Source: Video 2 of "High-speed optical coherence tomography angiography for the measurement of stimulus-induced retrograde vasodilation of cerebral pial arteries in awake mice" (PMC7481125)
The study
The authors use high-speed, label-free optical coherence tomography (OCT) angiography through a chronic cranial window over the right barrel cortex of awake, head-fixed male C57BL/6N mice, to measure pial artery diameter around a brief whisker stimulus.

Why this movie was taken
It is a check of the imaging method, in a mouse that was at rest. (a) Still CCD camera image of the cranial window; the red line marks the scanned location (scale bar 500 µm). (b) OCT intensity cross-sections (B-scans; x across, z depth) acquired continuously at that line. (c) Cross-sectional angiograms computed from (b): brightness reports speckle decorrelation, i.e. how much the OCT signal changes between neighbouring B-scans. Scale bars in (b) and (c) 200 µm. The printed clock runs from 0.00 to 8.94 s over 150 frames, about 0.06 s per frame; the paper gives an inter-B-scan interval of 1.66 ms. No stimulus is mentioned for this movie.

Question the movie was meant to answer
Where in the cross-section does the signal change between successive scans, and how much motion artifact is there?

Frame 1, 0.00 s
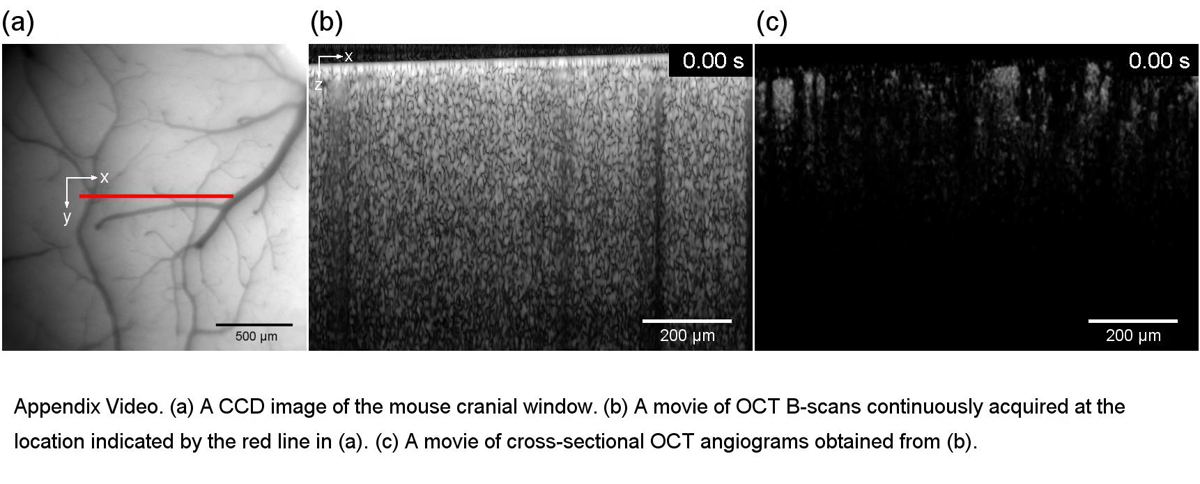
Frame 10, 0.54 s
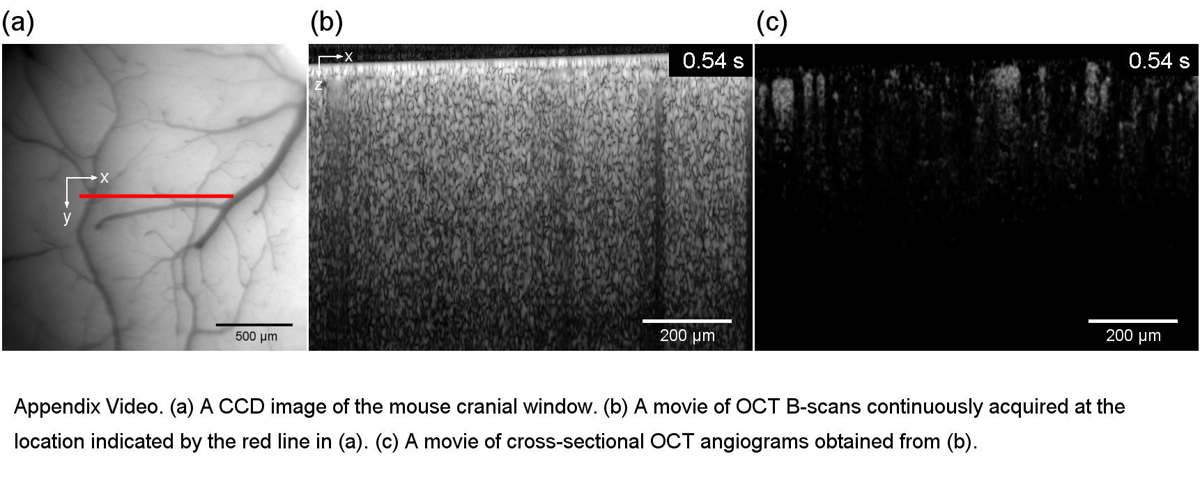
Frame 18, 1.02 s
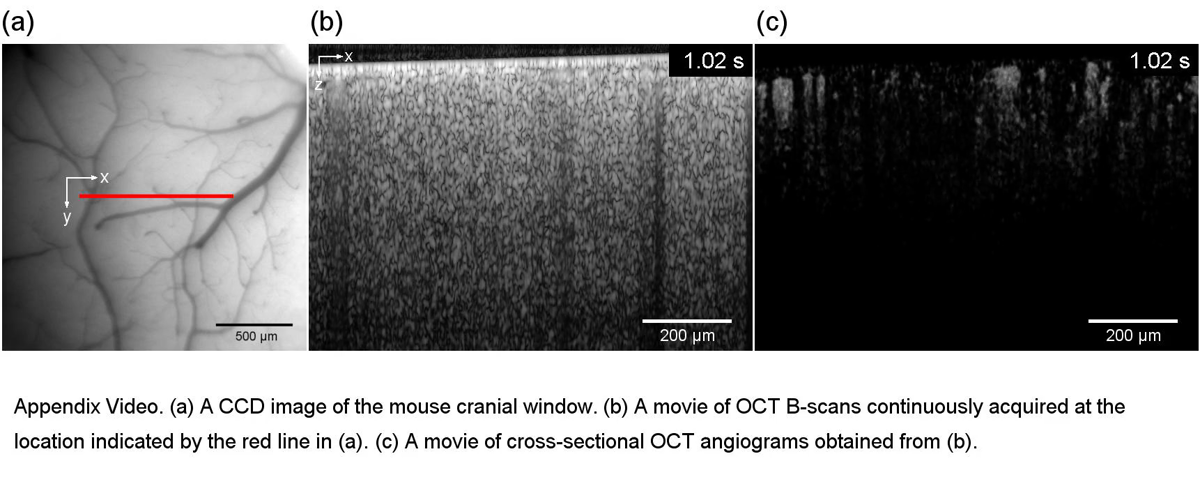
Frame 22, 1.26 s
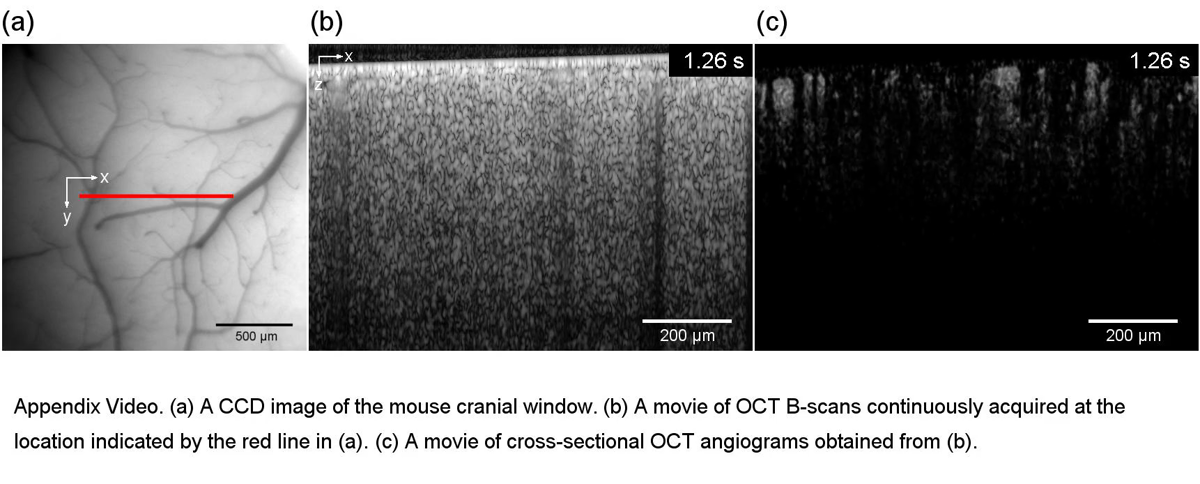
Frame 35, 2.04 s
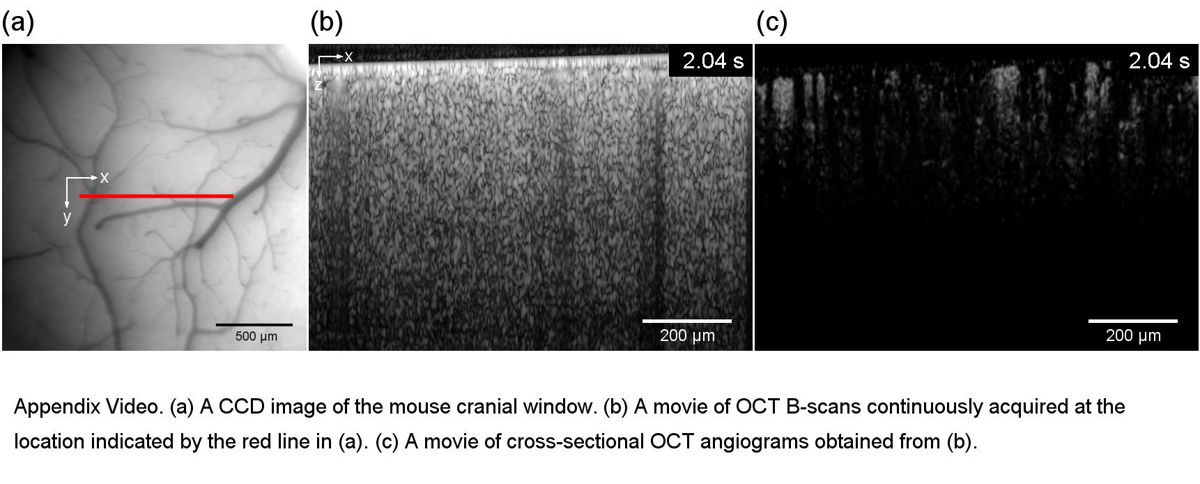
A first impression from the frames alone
The tissue decorrelates in a steady rhythm of about 6.6 Hz that the large vessels barely show. The notes measured a ±5% alternation of tissue decorrelation about every 0.15 s from start to end, drifting slightly in rate, with almost none in the vessel cores. A heartbeat near 10 per second, sampled every 0.06 s, would fold to this rhythm. If so, the heart shows more clearly outside the large vessels than inside them, as expected if red cells in large vessels already reshuffle the speckle fully within 1.66 ms. The tissue signal could come from pulsatile capillary flow or from sub-resolution jitter of solid tissue. A true rate near 6.6 Hz, or an instrument beat, is also possible. If cardiac, the movie holds a label-free pulse readout in what looks like quiet background.

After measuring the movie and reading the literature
Heartbeat-like flicker in quiet-looking mouse brain tissue
In one label-free recording of a resting mouse's brain, the dim tissue between the large surface vessels flickers in a steady rhythm that is probably the heartbeat, slowed by the movie's frame rate, while the bright centres of the large vessels show no clear flicker.

The movie was made to show that, in a resting mouse, only vessels change between successive OCT scans. What cannot be tested comes first: there is no ECG, no full-rate series, no phantom or dead animal, and no second recording. The second OCT movie appears to be the same recording, so the sample is one.

Within it, the dim tissue is not silent. Its decorrelation rises and falls at 6.61 Hz on the printed clock, with a peak 66 times the median power that no time-shuffle reached. The rhythm is in phase in 11 of 14 column bins, including those between the vessels, at 2-8% of display level. Clipping of the display inflates these percentages. The rate drifts more than a fixed tone in the measured background would (0 of 2,000 simulations).

The video file is not the cause. The encoder works in steps of 5.56 Hz, and the still photo and caption carry essentially nothing at 6.6 Hz. A separate rendering gives the same frequency and pattern. Source brightness is an unlikely cause: regressing it out leaves the rhythm.

None of 7 bright vessel cores follows the tissue rhythm at two standard errors. Individually they are too noisy to exclude an equal absolute change; pooled, they do (-0.28±0.22 levels against +0.47±0.08). The tails below vessels are mixed. Those under the left and right groups are largely quiet, but the middle vessel's tail pulses like parenchyma. I had first left that vessel out. The left vessels also carry the rhythm as a sideways shift of about 0.2 µm.

The heart is the best explanation, by inference. A 10.06 Hz beat sampled every 0.06 s folds to 6.61 Hz and lies inside the 400-700 per minute the authors cite. A 10 Hz instrument vibration would fold close by; the whisker bender runs at 10 Hz, but only for 0.3 s per trial.

Whether the tissue signal is small-vessel flow or tissue motion stays open. Saturation in fast vessels is established and fits the quiet cores, but veins would also be quiet, and the middle tail is not explained. The surface moves slightly at 6.62 Hz, which favours motion.

The source paper does not report the tissue rhythm (Figs 1-3 and S1-S3). Heartbeat signals are known by OCT in mouse cortical arterioles, in vessel-free human skin, and by laser speckle in awake mouse parenchyma. This is a modest new case of a known phenomenon.

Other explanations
1. Codec or display artefact (under 3%). Encoder period 5.56 Hz; still regions lack 6.6 Hz; two encodes agree.
2. Laser or detector gain (about 4%). Panel b brightness in the same parenchyma moves 0.019±0.011%, and removing it leaves the rhythm (0.372 to 0.360 levels); brightness-matched pixels under 2 of 3 vessel groups do not follow. Against me: intensity under the left vessels does show 6.6 Hz (0.092% in phase), and a fitted surface gain term is 4.6 times noise.
3. Instrument, galvo or holder vibration (about 10%). A 10 Hz source folds to 6.67 Hz, and the whisker bender runs at 10 Hz. Against: bender on 0.3 s per trial, none stated here; phase drift. The uneven tails argue against it, but only in 2 of 3 groups.
4. Cardiac bulk tissue motion (about 35%). For: surface lateral displacement at 6.62 Hz, vertical tissue displacement 3.0 times noise, adjacent panel-b similarity peaking at 3.47-3.5 Hz, the folded second harmonic. Against: surface amplitude about 0.012 px, some 27 nm, seemingly too small to change intensity speckle in 1.66 ms, though out-of-plane motion is unmeasured; the decorrelation lacks a clear second harmonic (1.4-1.7 times noise).
5. Breathing, sniffing or whisking near a true 6.6 Hz (about 5%). Not excluded.
6. Quiet cores because these vessels are veins. Not excluded; vessel type is not given.

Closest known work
Nearest: PMC5996864 (opened). OCT microangiography of anaesthetised mouse cortex, about 200 volumes/s: an arteriole and its small branch follow the heartbeat checked by oximeter, a venule does not. Same organ and signal class; differs in being anaesthetised, unaliased and about chosen vessels, not tissue background.
PMC7490763 (opened). Speckle decorrelation OCTA of human skin: heart rhythm in vessel-free tissue and single microvessels, agreeing with oximetry; saturation at high speed stated. Same principle; different organ and species, and the tissue pulse is read as pressure-driven motion.
PMC12361817 (opened). Laser speckle in awake mouse cortex: pulsatility index falls from arteries through parenchyma to veins. Same tissue; different method.
PMC6491022 (cardiac pulsatility mapping by laser speckle): could not be opened.
Left as new: only the example in awake mouse cortex by short-interval OCT decorrelation, with the rhythm in dim tissue and not in the bright cores.

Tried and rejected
Claim that all vessel tails are quiet: withdrawn, the middle vessel's tail pulses. Codec period: different frequency. Brightness gain: regressed out, rhythm stayed. Equal absolute modulation hidden in bright pixels: rejected when pooled, not core by core. Harmonics to separate 6.6 from 10.06 Hz: both fold to about 3.46 Hz. Phase lag along the fast axis: not run, the expected 4-6° is below the phase error. Heart rate from Fig. 2(d): resolution too low. Unexplained: a slower fall of 16-20% in dim parenchyma at frames 85-105, anticorrelated with slow panel b brightness (r about -0.6), and lesser peaks at 3.79 and 4.61 Hz.

